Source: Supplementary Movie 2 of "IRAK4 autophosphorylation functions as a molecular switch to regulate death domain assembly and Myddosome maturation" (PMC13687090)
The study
The Myddosome is a signalling complex built from MyD88 and IRAK kinases, which carry a death domain and a kinase domain. The authors film fluorescently tagged components in living mouse EL4 cells on supported lipid bilayers carrying IL-1β, and test what the kinase domains do in assembly.

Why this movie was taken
It compares full-length IRAK1 (top row) with IRAK1 lacking its kinase domain (IRAK1-Delta KinaseDomain, bottom row). Both rows are triple-knockout cells (MyD88, IRAK4 and IRAK1 removed; "3xKO") given back MyD88, full-length IRAK4-GFP and the IRAK1 version tagged with mScarlet. Columns: IRAK4 and IRAK1 in inverted grey (dark = signal), then merge (IRAK4 green, IRAK1 magenta, overlap pale or white). TIRF microscopy, which shows the cell surface touching the bilayer; one frame every 3 s, printed clock 0 to 600 s. The length of the red scale bar is not stated for the movie.

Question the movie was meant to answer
Does removing the IRAK1 kinase domain change whether, when and for how long IRAK1 signal coincides with IRAK4 signal?

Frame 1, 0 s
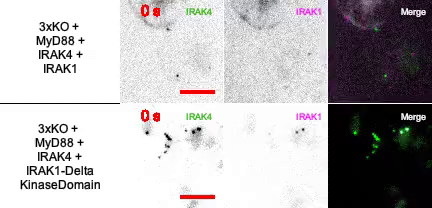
IL-1β on the bilayer stands in for ligand on a neighbouring surface. When an EL4 cell lands, IL-1 receptors bind it and cluster, and their cytoplasmic TIR domains recruit MyD88. From other work, MyD88 death domains then form an oligomer that recruits IRAK4 and then IRAK1 (PMC8105725), concentrating the kinases so that they can phosphorylate and signal toward NF-κB. IRAK1 is thought to become heavily phosphorylated and then leave the complex (PMC6161786), although in LPS-treated macrophages its association lasts up to 2 h (PMC6166714). Its kinase domain could therefore influence both its entry and its stay, and removing it while leaving IRAK4 intact tests that.

At 0 s the full-length IRAK1 cells are at an early stage: one cell already touches the bilayer, with both kinases mostly diffuse beneath it, and a second is only a faint IRAK4 haze, probably just settling. The few IRAK4 puncta, one at the first cell's edge and one away from it, have no clear IRAK1 partner, and a faint IRAK1 spot in the second cell's haze lacks IRAK4.

The truncated-IRAK1 cells already carry several dense IRAK4 assemblies. Two beneath one cell contain IRAK1-ΔKD, so the kinase domain is not strictly required for coincidence with IRAK4, while a chain of others shows at most a trace at one end. Those assemblies predate filming, so their timing is unknown, and display contrast appears to differ between rows, so brightness cannot be compared.

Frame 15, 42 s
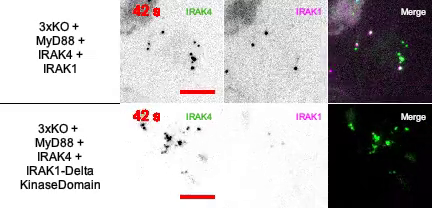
Full-length IRAK1 is now joining assemblies that IRAK4 has already entered. The isolated IRAK4 punctum seen at 0 s was without IRAK1 at 6 s, shows it faintly at 9 s and clearly by 15 s. The punctum at the first cell's edge gains IRAK1 over the same seconds, and one that appears near that cell at 18 s gains it faintly by 27-33 s and clearly by 39 s. Delays of about 9-15 s fit IRAK1 death domains adding to a MyD88-IRAK4 base. IRAK4 puncta also multiply and converge at the second cell, yet its largest cluster carries only faint, fluctuating IRAK1 from 27 s, so IRAK4 accumulation alone does not ensure rapid loading. The initially isolated punctum joins this group, so it probably belonged to that cell.

In the truncated row, the two IRAK1-ΔKD signals fade, one to undetectable by 18 s and the other nearly so by 42 s, while IRAK4 persists. A trace at the end of the IRAK4 chain comes and goes. IRAK1-ΔKD may be held less stably, but mScarlet bleaching remains possible, and these few assemblies cannot establish a shorter stay.

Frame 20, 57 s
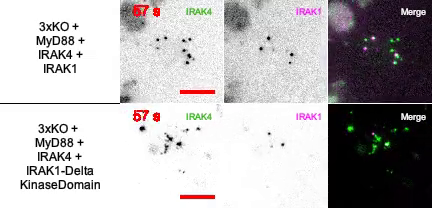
Full-length IRAK1 now loads strongly into the second cell's largest IRAK4 cluster, so its weak signal up to 42 s was a delay rather than exclusion. IRAK1 is faint there at 45 s, distinct by 48 s and strong by 54 s, again fitting death-domain addition to an existing MyD88-IRAK4 base. Just below, IRAK1 weakens in an assembly that keeps its IRAK4, perhaps through partial release, although bleaching could do the same. One assembly on the cell's opposite side keeps strong IRAK1 while its IRAK4 becomes weak, so the two signals need not change together. Several IRAK4 puncta still lack detectable IRAK1.

IRAK1-ΔKD returns at one of the two assemblies where it had faded: this one has moved into the main cluster, shows signal by 48 s and is strong at 57 s. The other keeps its IRAK4 but stays without it. A new strong IRAK1-ΔKD focus arises by 48 s at the end of the IRAK4 chain, where only a trace had flickered. This revises my last note, since bleaching alone cannot explain a reversible loss. Repeated binding is plausible, but mScarlet blinking or slight axial movement could contribute. Most neighbouring IRAK4 assemblies remain without detectable IRAK1-ΔKD.

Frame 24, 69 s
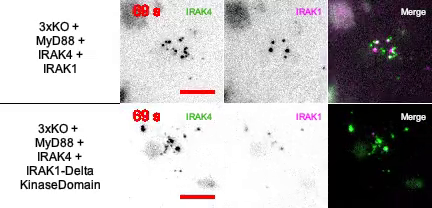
Full-length IRAK1 keeps loading onto existing IRAK4 assemblies. In the second cell, a closely spaced pair with IRAK4 but no IRAK1 at 57 s gains a faint IRAK1 signal at 60 s, distinct by 63 s and retained at 69 s. The assembly below the large cluster regains strong IRAK1 by 66 s, so bleaching alone cannot explain the weakening noted at 57 s. New IRAK4 puncta appear at the flank and interior, mostly without IRAK1, so the cell is still starting assemblies. The two flanks draw inward, probably carried by actin flow or cell contraction.

IRAK1-ΔKD behaves differently at its two strong sites. The one in the main cluster dims at 60 s, brightens by 66 s and weakens at 69 s while IRAK4 stays high, through rebinding, local membrane movement or blinking. The one at the chain end instead loses most of its IRAK4 by 63-69 s and keeps IRAK1-ΔKD, so IRAK1 may outlast IRAK4 there. A large, long-standing peripheral IRAK4 assembly now shows weak but sustained IRAK1-ΔKD, suggesting slow recruitment. Equally strong IRAK4 there gave almost no signal up to 57 s, so GFP bleed-through cannot explain it.

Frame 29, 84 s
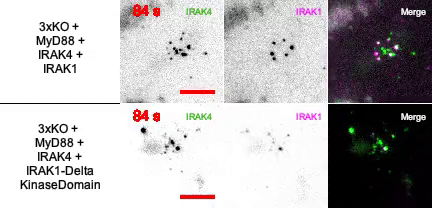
Small IRAK4 assemblies under the second full-length cell are coalescing as well as being added. Two flank puncta, distinct at 72 s, draw together at 75 s and form one rounded, IRAK1-positive body by 78–81 s. Receptors diffusing in the fluid bilayer and actin flow probably bring such assemblies together, so some growth need not be new recruitment. An outlying IRAK4 punctum strengthens from 69 to 75 s but still lacks IRAK1 at 84 s, as do most interior puncta, so the lag varies. At the opposite flank, IRAK4 and IRAK1 appear together at 84 s: either both joined within one 3 s interval, or a preformed complex entered the TIRF field.

IRAK1-ΔKD stays clearly visible in the large central IRAK4 assembly from 75 to 84 s, and another assembly gains a weak signal by 81 s. Association without the kinase domain can therefore last several frames; it is not always flickering. Most IRAK4 there remains unpaired. A neighbouring cell's diffuse footprint fades without puncta, probably from loosening contact.

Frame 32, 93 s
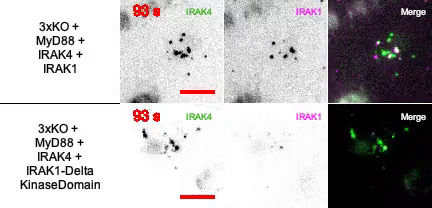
Full-length Myddosomes are now growing mainly by consolidation. Under the second cell, interior IRAK4 puncta that were separate at 84 s crowd into a nearly continuous cluster by 90-93 s, probably as actin flow gathers receptor-bound complexes. Much of it still has little or no detectable IRAK1, so bringing IRAK4 assemblies together does not immediately recruit IRAK1. The largest IRAK1-positive assembly gains a neighbour, and its IRAK1 signal broadens too. On the opposite flank, two IRAK1 puncta become one by 90 s, which stays strong although IRAK4 is weak there at 93 s. At the upper flank, IRAK1 fades while IRAK4 strengthens, perhaps by release, blinking or bleaching. A new cell's diffuse footprint expands without puncta, indicating early contact.

In the truncated row, the large peripheral IRAK4 body elongates by 90 s and resolves into a short chain by 93 s. It was probably several assemblies, pulled apart by membrane or actin movement. It has lost the weak IRAK1-ΔKD it carried at 60-84 s, although its IRAK4 is undiminished, so that association was temporary. The central assembly's IRAK1-ΔKD dims but persists while IRAK4 stays strong.

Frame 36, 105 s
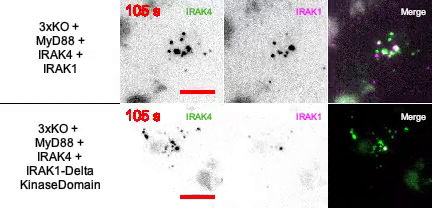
IRAK1 is now entering a large IRAK4 cluster that had first gathered without it. Under the second full-length cell, the crowded interior IRAK4 assemblies round up by 99 s, and the central body's barely visible IRAK1 becomes a distinct focus by 96 s and strengthens steadily to 105 s. IRAK1 probably docks locally, or one IRAK1-positive complex has merged in. The neighbouring IRAK1-rich assembly also compacts and intensifies, through fusion, further recruitment or both. A flank IRAK4 punctum strengthens from 96 s, and another appears beyond the main group. Both lack clear IRAK1, so initiation continues, while an isolated IRAK4 punctum nearly vanishes, by disassembly or by leaving the TIRF field.

IRAK1-ΔKD recovers strongly in the large central IRAK4 assembly by 99-102 s, so its dimming at 93 s was not lasting loss. It also returns to the peripheral chain at 96-102 s, about 10 s after disappearing there, while IRAK4 barely changes. That argues for renewed binding, or blinking, rather than bleed-through. A neighbouring cell's IRAK4 footprint strengthens without puncta, consistent with closer membrane contact before assembly.

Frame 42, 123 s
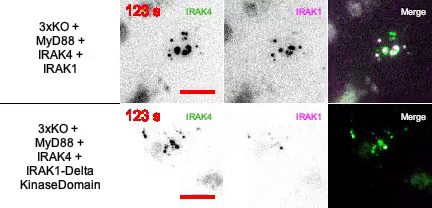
The second full-length cell is packing its Myddosomes into fewer, larger bodies as IRAK1 spreads among them. The two main IRAK4 bodies enlarge and round by 123 s, and the central one keeps and strengthens its IRAK1 focus. In its neighbour, the strong single IRAK1 signal becomes several foci by 123 s, so IRAK1 probably stays in subdomains of fused assemblies. An IRAK4 punctum at the outer flank shows faint IRAK1 at 117 s and clear IRAK1 at 120-123 s, another delayed entry. The upper IRAK4 pair instead gains IRAK1 at 108-117 s and loses it by 120 s while its IRAK4 stays, so first occupancy can be brief. On the opposite flank, the IRAK1-rich, IRAK4-poor site regains IRAK4, probably by merging with the adjacent IRAK4 punctum.

IRAK4 assemblies also consolidate in the truncated cell, most visibly at 120-123 s, so clustering does not need the IRAK1 kinase domain. IRAK1-ΔKD remains at one large assembly throughout and, after a gap at 108 s, at the peripheral chain, which weakens my early suggestion of generally unstable binding. Most of the enlarged cluster has little or none.

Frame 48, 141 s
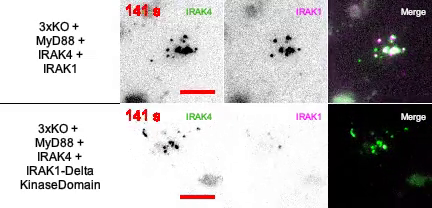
Full-length IRAK1 re-enters an established IRAK4 assembly while the second cell's Myddosomes keep fusing. The upper IRAK4 pair, which lost its brief IRAK1 by 120 s, draws into one body around 129 s just as strong IRAK1 appears there. This time IRAK1 is retained, and it is strong at 141 s. Fusion and recruitment coincide, but one example cannot show that clustering stabilises loading. The two main IRAK4 bodies touch by 129-132 s and are continuous by 135 s, yet IRAK1 stays in separate foci within them, which supports the subdomain idea. A nearby flank site keeps strong IRAK1 as its IRAK4 weakens, so IRAK1 may outlast IRAK4 there, although GFP bleaching could contribute. An outlying IRAK4 punctum appears at 141 s without IRAK1, probably a new assembly.

IRAK1-ΔKD dims at its main site from about 132 s, while IRAK4 persists. It remains detectable, and because earlier dimming there reversed, this may be partial release, blinking or bleaching. IRAK4 in the peripheral chain rejoins into one curved body, which carries weak IRAK1-ΔKD through most of the interval and is almost without it at 132 and 141 s.

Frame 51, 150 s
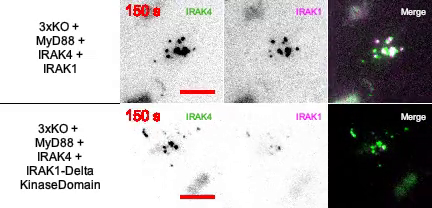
Full-length IRAK1 remains concentrated in discrete parts of the merged IRAK4 assembly. The second cell's central IRAK4 body stays continuous, but its IRAK1 separates more clearly into two strong foci by 150 s, so joined Myddosomes are not quickly mixing their IRAK1. Just above, IRAK4 bodies pack side by side from 144 s. The ratio keeps diverging at the flanks: one site keeps strong IRAK1 as its IRAK4 weakens, whereas another gains IRAK4 as its IRAK1 weakens. Opposite trends in one cell argue against uniform bleaching and suggest local exchange or merging. A faint outlying IRAK4 spot is present at 144-147 s and undetectable at 150 s, so it is either aborted or slipping out of the TIRF field.

IRAK1-ΔKD recovers at its main site by 144 s, so that dimming again reversed. It gains a second nearby focus by 150 s, and the curved peripheral IRAK4 body carries a clear focus again from 144 s after the gap at 141 s. A new IRAK4 punctum at 150 s lacks it. The neighbouring cell's footprint elongates without puncta, probably by spreading or crawling.

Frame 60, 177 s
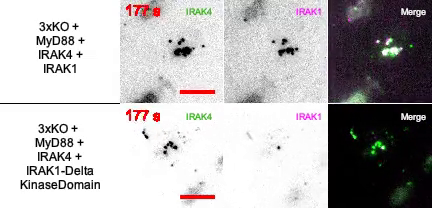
The second full-length cell is drawing its peripheral Myddosomes into the centre. Two IRAK4 bodies at its flank come together by 156 s and join the central mass by 168 s, probably carried by actin flow. A small punctum below the mass, visible from 156 s, is also absorbed. IRAK1 now forms a row of foci along most of the mass, so merging adds IRAK1-bearing subdomains without visibly mixing them. Initiation continues: an outlying IRAK4 punctum is visible by 156 s, close to where one was lost at 150 s, and strengthens, yet still lacks IRAK1 at 177 s, a lag of at least about 20 s. On the opposite side, an outlying IRAK4 punctum fades as it drifts inward.

In the truncated row, the neighbouring cell, long without puncta, builds one under observation. IRAK4 is clear there by 162 s, and IRAK1-ΔKD is absent at 162 s, faint by 171 s and clear at 174 s. This is the first truncated assembly whose start was filmed, and its lag of about 10 s resembles the early full-length entries. IRAK1-ΔKD is strong again at its main site, while the second focus seen at 150 s weakens; most clustered IRAK4 remains unpaired.

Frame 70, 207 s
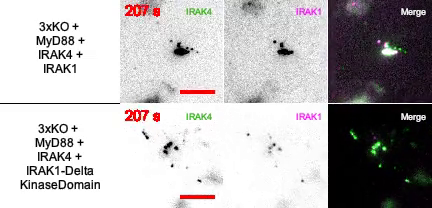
Full-length Myddosomes are condensing into one compact body. Under the second cell, the lobed IRAK4 mass smooths and rounds, and its row of IRAK1 foci becomes nearly continuous by 192 s. The earlier subdomains therefore were not permanent: IRAK1 probably filled the gaps, mixed or packed below optical resolution. One flank site remains IRAK1-rich as its IRAK4 weakens. IRAK4 puncta line up on the opposite side by 198 s, still without clear IRAK1, so initiation continues.

IRAK1-ΔKD now spreads across more IRAK4 assemblies. Its main site weakens from 183 s while foci appear at neighbouring bodies and strengthen to 207 s, when they match or exceed it. This revises my view that most clustered IRAK4 is unpaired. The peripheral chain, which has carried weak IRAK1-ΔKD almost continuously, brightens at 186 s and again at 207 s without more IRAK4, so the change is real recruitment, or blinking, and not bleed-through. In the neighbouring cell, the IRAK4 punctum strengthens by 183 s, appears double at 198 s, then single or elongated. Its IRAK1-ΔKD is clear through most of this interval, dipping briefly near 198 s. Another footprint arrives and fragments without bright puncta, probably a transient contact.

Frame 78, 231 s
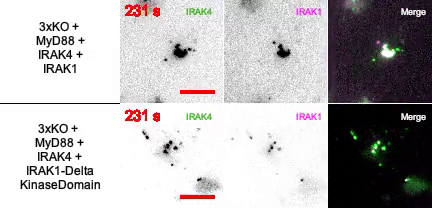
Full-length Myddosome consolidation and new initiation continue side by side. Under the second cell, the central IRAK4-IRAK1 mass rounds up further. A new IRAK4 punctum appears at its flank by 216 s and strengthens by 222 s, yet still lacks detectable IRAK1 at 231 s, consistent with IRAK4 assembling first. The older IRAK1-rich, IRAK4-poor site persists opposite. A cell at the field edge loses most of its diffuse footprint without forming puncta, probably by lifting or crawling away.

IRAK1-ΔKD is now holding on for a minute or more. At the neighbouring cell's IRAK4 assembly it has been present since about 171 s, apart from a brief dip, and is strongest at 222 s. A second IRAK4 punctum resolves beside it by 228 s, through new assembly or separation, with little or no IRAK1-ΔKD. On the peripheral chain, IRAK1-ΔKD fluctuates, with a dip at 228 s that reverses by 231 s while IRAK4 stays strong, so it is not simply declining. In the main cluster, IRAK1-ΔKD strengthens in most of the aligned bodies by 228 s but remains uneven.

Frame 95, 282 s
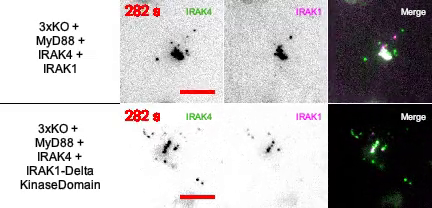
Under the neighbouring truncated-IRAK1 cell, IRAK4 assemblies outlast most of the diffuse footprint around them. Its haze slides off from 249 s and has left the site by 273 s, yet one IRAK4 punctum stays put and a second lies beside it at 273-282 s. IL-1β-bound receptors probably hold them to the bilayer, in membrane still attached or left behind. The first punctum keeps its IRAK1-ΔKD until about 270 s, a stay of roughly 100 s, and then loses it within 3-6 s as the haze leaves while its IRAK4 is unchanged. That fits release, perhaps linked to losing cell contact, though bleaching is possible. The second never shows it.

In the main truncated cell, separate IRAK4 bodies align into a nearly continuous rod by 264-282 s, with IRAK1-ΔKD along much of it, so late consolidation and broad co-occupancy do not require the kinase domain. The peripheral chain instead splits into weaker puncta.

The full-length central mass persists. An outlying IRAK4 punctum visible from 240 s still lacks IRAK1 at 282 s. So does the flank punctum first seen at 216 s, apart from one frame at 273 s, although it nearly vanished at 246-261 s. Nearby, a separate IRAK1 punctum with little IRAK4 is clear at 282 s, perhaps an assembly that has lost IRAK4 or a complex shed from the mass.

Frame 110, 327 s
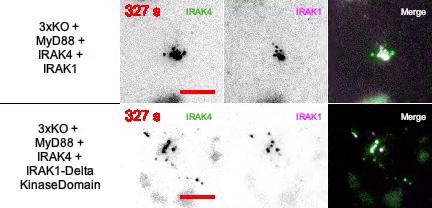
IRAK1-ΔKD keeps accumulating in established IRAK4 assemblies. The peripheral chain, which held it weakly before, roughly doubles its IRAK1-ΔKD by 291-300 s and keeps rising to 327 s while its IRAK4 compacts into a short rod. The body beside the main rod also gains IRAK1-ΔKD, and a site at the old chain end is again IRAK1-rich with little IRAK4. At the neighbouring cell's stationary pair, IRAK1-ΔKD returns clearly to one punctum at 303-318 s and drops to a trace by 321-327 s. Bleaching alone therefore cannot explain the earlier loss, and if this is rebinding rather than blinking, the assembly probably still contacts cytosol instead of lying in abandoned membrane.

In the full-length cell, the flank IRAK4 punctum first seen at 216 s is drawn toward the central mass, still without stable IRAK1 more than 100 s later, although it was barely visible for part of that time. On the other side, the outlying IRAK1-rich punctum fades by 306 s, and the IRAK4 punctum from 240 s beyond it weakens without ever gaining clear IRAK1, through disassembly or leaving the TIRF field. New diffuse footprints appear in both rows, without bright puncta so far, consistent with fresh contacts.

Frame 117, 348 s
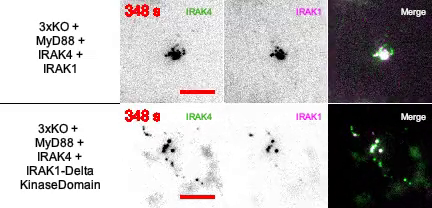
The slow flank IRAK4 punctum now reaches the full-length central mass without having visibly loaded IRAK1 itself. It draws in as a short arm beside an IRAK1-positive body at the mass's edge, whose IRAK1 is already distinct by 330-333 s and strong at 348 s. The junction becomes double-positive, but the IRAK1 lies at the base of the arm and not at its tip, so merging next to IRAK1-bearing material explains it at least as well as late binding. The fresh footprint near this cell retracts by 348 s without forming puncta, so contact alone did not start visible assembly.

Without its kinase domain, IRAK1 again stays put: IRAK1-ΔKD persists in several main-cluster bodies throughout and holds at the inner part of the peripheral chain. Around 336-348 s that chain extends an IRAK4-positive outer tip with no clear IRAK1-ΔKD. Below the main cluster, hazy IRAK4 sharpens into puncta, mostly unpaired, suggesting new or consolidating assemblies. The stationary pair carries at most a trace of IRAK1-ΔKD, while neighbouring membrane haze spreads close to it, probably from a cell crawling or re-contacting.

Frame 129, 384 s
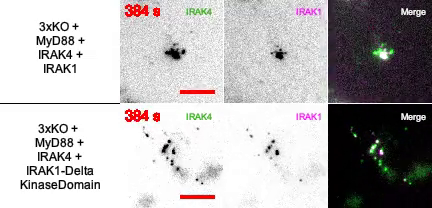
Occupancy by full-length IRAK1 also proves reversible at the edge of a mature assembly. The focus at the base of the arm loses most of its IRAK1 by 354 s while IRAK4 stays; faint IRAK1 returns at 357-363 s, is lost again and reappears as a thin line at 384 s. The double-positive state at 348 s therefore did not last. Release and rebinding, blinking or axial movement could all contribute, while IRAK1 in the core persists.

IRAK1-ΔKD returns to one punctum of the stationary pair at 357-360 s and remains through 384 s, about 25 s so far. Its IRAK4 barely changes and the equally bright punctum beside it shows none, which favours renewed binding over bleed-through. The nearby footprint shrinks, then spreads again, but the pair does not move, so its anchor is probably ligand-bound receptor.

Below the main cluster, IRAK4 puncta extend into a trail. The ones nearest the cluster carry IRAK1-ΔKD and most of the others do not, so assembly there probably continues. The peripheral chain sheds a small IRAK4 piece and its IRAK1-ΔKD weakens by about a third but stays clear, whereas the body beside the rod elongates and keeps strong signal.

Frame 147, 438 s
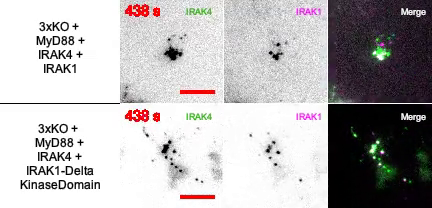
IRAK1-ΔKD is settling into another long stay. One punctum of the stationary pair, where it returned at 357-360 s, still carries it at 438 s, about 80 s later, while the adjacent IRAK4 punctum stays unpaired. The nearby footprint withdraws by 402 s without displacing either, so the kinase domain is not needed for prolonged co-occupancy, although sampling cannot exclude brief exchange. The peripheral chain loses most of its IRAK1-ΔKD at 405-429 s and regains it by 438 s.

Below the main truncated cluster, IRAK4 resolves into a row of compact puncta. The diffuse footprint around the row's end broadens from 420 s, probably through spreading contact, and one more punctum in the row becomes strongly IRAK1-ΔKD-positive at 435-438 s after only weak, intermittent signal, fitting delayed entry. Beside the rod, IRAK4 shrinks to a smaller body while IRAK1-ΔKD persists.

In the full-length cell, core IRAK1 separates again into discrete foci by 411 s, so its earlier near-continuity reflected close packing more than stable mixing. Small IRAK4 puncta gather above the mass, and by 438 s an IRAK1-rich punctum with little IRAK4 lies between. A cell at the field edge shows its first IRAK4 puncta at 438 s, without clear IRAK1.

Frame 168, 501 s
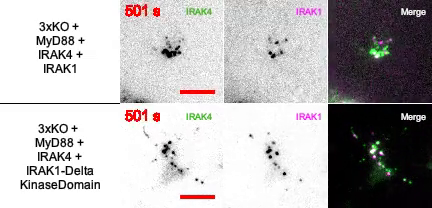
IRAK1-ΔKD, like the full-length protein, remains bound in the truncated cell for long periods while redistributing. One punctum of the stationary pair has carried it since 357 s and still does at 501 s, more than 140 s. It dims by about a third from 456 s and is weakest at 480-486 s, then recovers, so there was no lasting release. At 453 s, an IRAK1-ΔKD punctum with little IRAK4 appears beside this pair and travels toward the row below the main cluster, reaching its end by 498-501 s. It may be a complex that has lost IRAK4, probably carried by actin flow. A new IRAK4 punctum without IRAK1-ΔKD, visible from about 471 s, is drawn toward the same row. The row's other puncta also gain IRAK1-ΔKD, while the peripheral chain keeps it as IRAK4 thins.

The full-length central mass loosens into an arc of IRAK4 lobes by 492-501 s. IRAK1 is concentrated in a few of them, leaving others largely unpaired, and IRAK1-rich, IRAK4-poor puncta persist above. IRAK4 can therefore be the minor partner with either IRAK1 version. The field-edge cell spreads its footprint, but its early puncta are not clearly retained.

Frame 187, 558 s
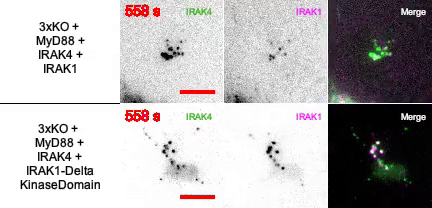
Full-length IRAK1 and IRAK1-ΔKD now diverge in the mature assemblies. In the full-length cell, IRAK1 foci stay distinct until about 528 s, then fade across the central mass by 549-558 s, while IRAK4 persists and gathers into a large lobed body at one end. IRAK1 may be released after phosphorylation, as known from other work, but mScarlet bleaching or a slight loss of contact could contribute.

IRAK1-ΔKD remains strong in most main-cluster bodies as the former rod settles into separate puncta. That would fit a kinase domain promoting release, but one cell per version and different contrast cannot establish it. At the row's end, IRAK4 puncta crowd together by 528 s, and IRAK1-ΔKD is clearly paired with IRAK4 there by 558 s. The peripheral chain thins in both signals.

The diffuse footprint spreads past the row from 540 s and reaches the stationary pair, which dims but stays anchored. At its opposite edge, a new IRAK4 punctum appears by 519 s, strengthens, and still lacks IRAK1-ΔKD, so initiation continues.

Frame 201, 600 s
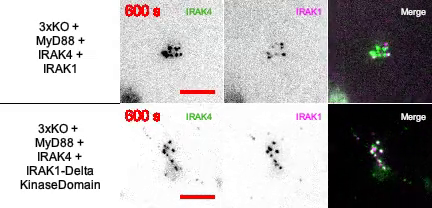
Full-length IRAK1 rebuilds distinct foci by 585-600 s, so the fading I read at 558 s as possible release was at least partly reversible, and the apparent divergence between versions weakens. Nearby IRAK4 puncta draw into the central assembly, yet its large lobed body stays mostly unpaired. IRAK1 is concentrated in a few flanking bodies, one with relatively little IRAK4. Rebinding or axial movement could restore the signal.

IRAK1-ΔKD stays strong in the main cluster and along the row below, which straightens as the diffuse footprint contracts toward it, probably as the cell retracts. The stationary pair keeps its place but loses most of its IRAK4 by 594-600 s, as does an isolated punctum, through disassembly, bleaching or lost contact. A new footprint arrives without puncta.

In this movie, therefore, the kinase domain is not required for delayed entry or long co-occupancy. Whether it changes typical lag or dwell time needs many tracked assemblies.

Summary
IL-1β on the bilayer clusters receptors, which recruit MyD88. From other work, MyD88 oligomers then recruit IRAK4 and IRAK1 in sequence, on average about 14 s and 41 s after MyD88 appears (PMC8105725). Here full-length IRAK1 usually became visible after IRAK4, within about 9-15 s at the early puncta, while some later puncta stayed unpaired for much longer. Between 0 and 93 s the full-length cell built many IRAK4 puncta, only some IRAK1-positive. By 177 s these had merged into a central mass with IRAK1 along most of it, while new puncta still formed around it. Co-occupancy was greatest near 250 s. The mass later loosened, and by 600 s IRAK1 occupied a few foci while much IRAK4 was unpaired.

The truncated cell began with established IRAK4 assemblies, two containing IRAK1-ΔKD. Most IRAK4 in the main cluster was unpaired through 177 s. IRAK1-ΔKD then spread, marking several bodies by 216-231 s and most of the main cluster and adjoining row at 600 s. Clustering, probably aided by actin flow, occurred with both versions.

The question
The movie answers this partly. For whether, the answer is clear: IRAK1-ΔKD coincides with IRAK4 from 0 to 600 s, so the kinase domain is not essential. GFP bleed-through does not explain this, because neighbouring puncta with equally bright IRAK4 show no IRAK1-ΔKD, and IRAK4 lacking its kinase domain, in Supplementary Movie 1, has almost no IRAK1 at its puncta.

For when, the one truncated assembly whose birth was clearly filmed gained IRAK1-ΔKD about 10 s after IRAK4 (162 to 171-174 s), like early full-length entries. Widespread co-occupancy came later in the truncated main cluster, but those assemblies predate filming and display contrast differs, so slower loading is not established.

For how long, the same truncated assembly carried IRAK1-ΔKD for about 100 s (171-270 s), again at 303-318 s, and then from 357 s to about 546 s, roughly 190 s; the peripheral chain was positive for most of 111-400 s. Full-length IRAK1 covered most bright IRAK4 near 250 s but little by 576 s, while IRAK1-ΔKD coverage kept rising. This hints at longer retention without the kinase domain. However, full-length signal partly recovered by 585-600 s, mScarlet bleaching may contribute to its decline, and there is essentially one main cell per version. The full-length cell is also the one shown in Supplementary Movie 1, so that movie is not a replicate.

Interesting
First, some puncta are IRAK1-rich but IRAK4-poor, with either version (full-length at 93 and 600 s). At one truncated site IRAK4 falls to a small fraction between 48 and 69 s while IRAK1-ΔKD stays and neighbouring IRAK4 persists, so uniform GFP bleaching cannot explain it. IRAK1 may outlast IRAK4 or leave with part of the complex. Confidence is moderate. Swapping fluorophores and two-colour FRAP would test it.

Second, full-length IRAK1 stays in foci inside merged IRAK4 bodies (177 s), and discrete foci reappear after close packing. Joined Myddosomes may keep separate identities instead of mixing. In FRAP of wild-type complexes IRAK1 recovers less than 20% in 60 s (PMC8105725), which fits poor mixing. Confidence is moderate at this resolution. Super-resolution imaging, or photoconverting IRAK1 in one assembly before fusion, would test it.

Third, a pair of IRAK4 puncta in the truncated row stays in place while the surrounding diffuse footprint moves away (by 273 s). One loses IRAK1-ΔKD as the haze leaves and regains it later; the other never shows it. Ligand-bound receptors may anchor assemblies that can still take up IRAK1-ΔKD from cytosol. Confidence in the anchoring is good, but low for rebinding, since blinking could contribute and the FRAP result argues against free exchange. A membrane dye would show whether they remain attached to a cell, and FRAP of IRAK1-ΔKD would test exchange.

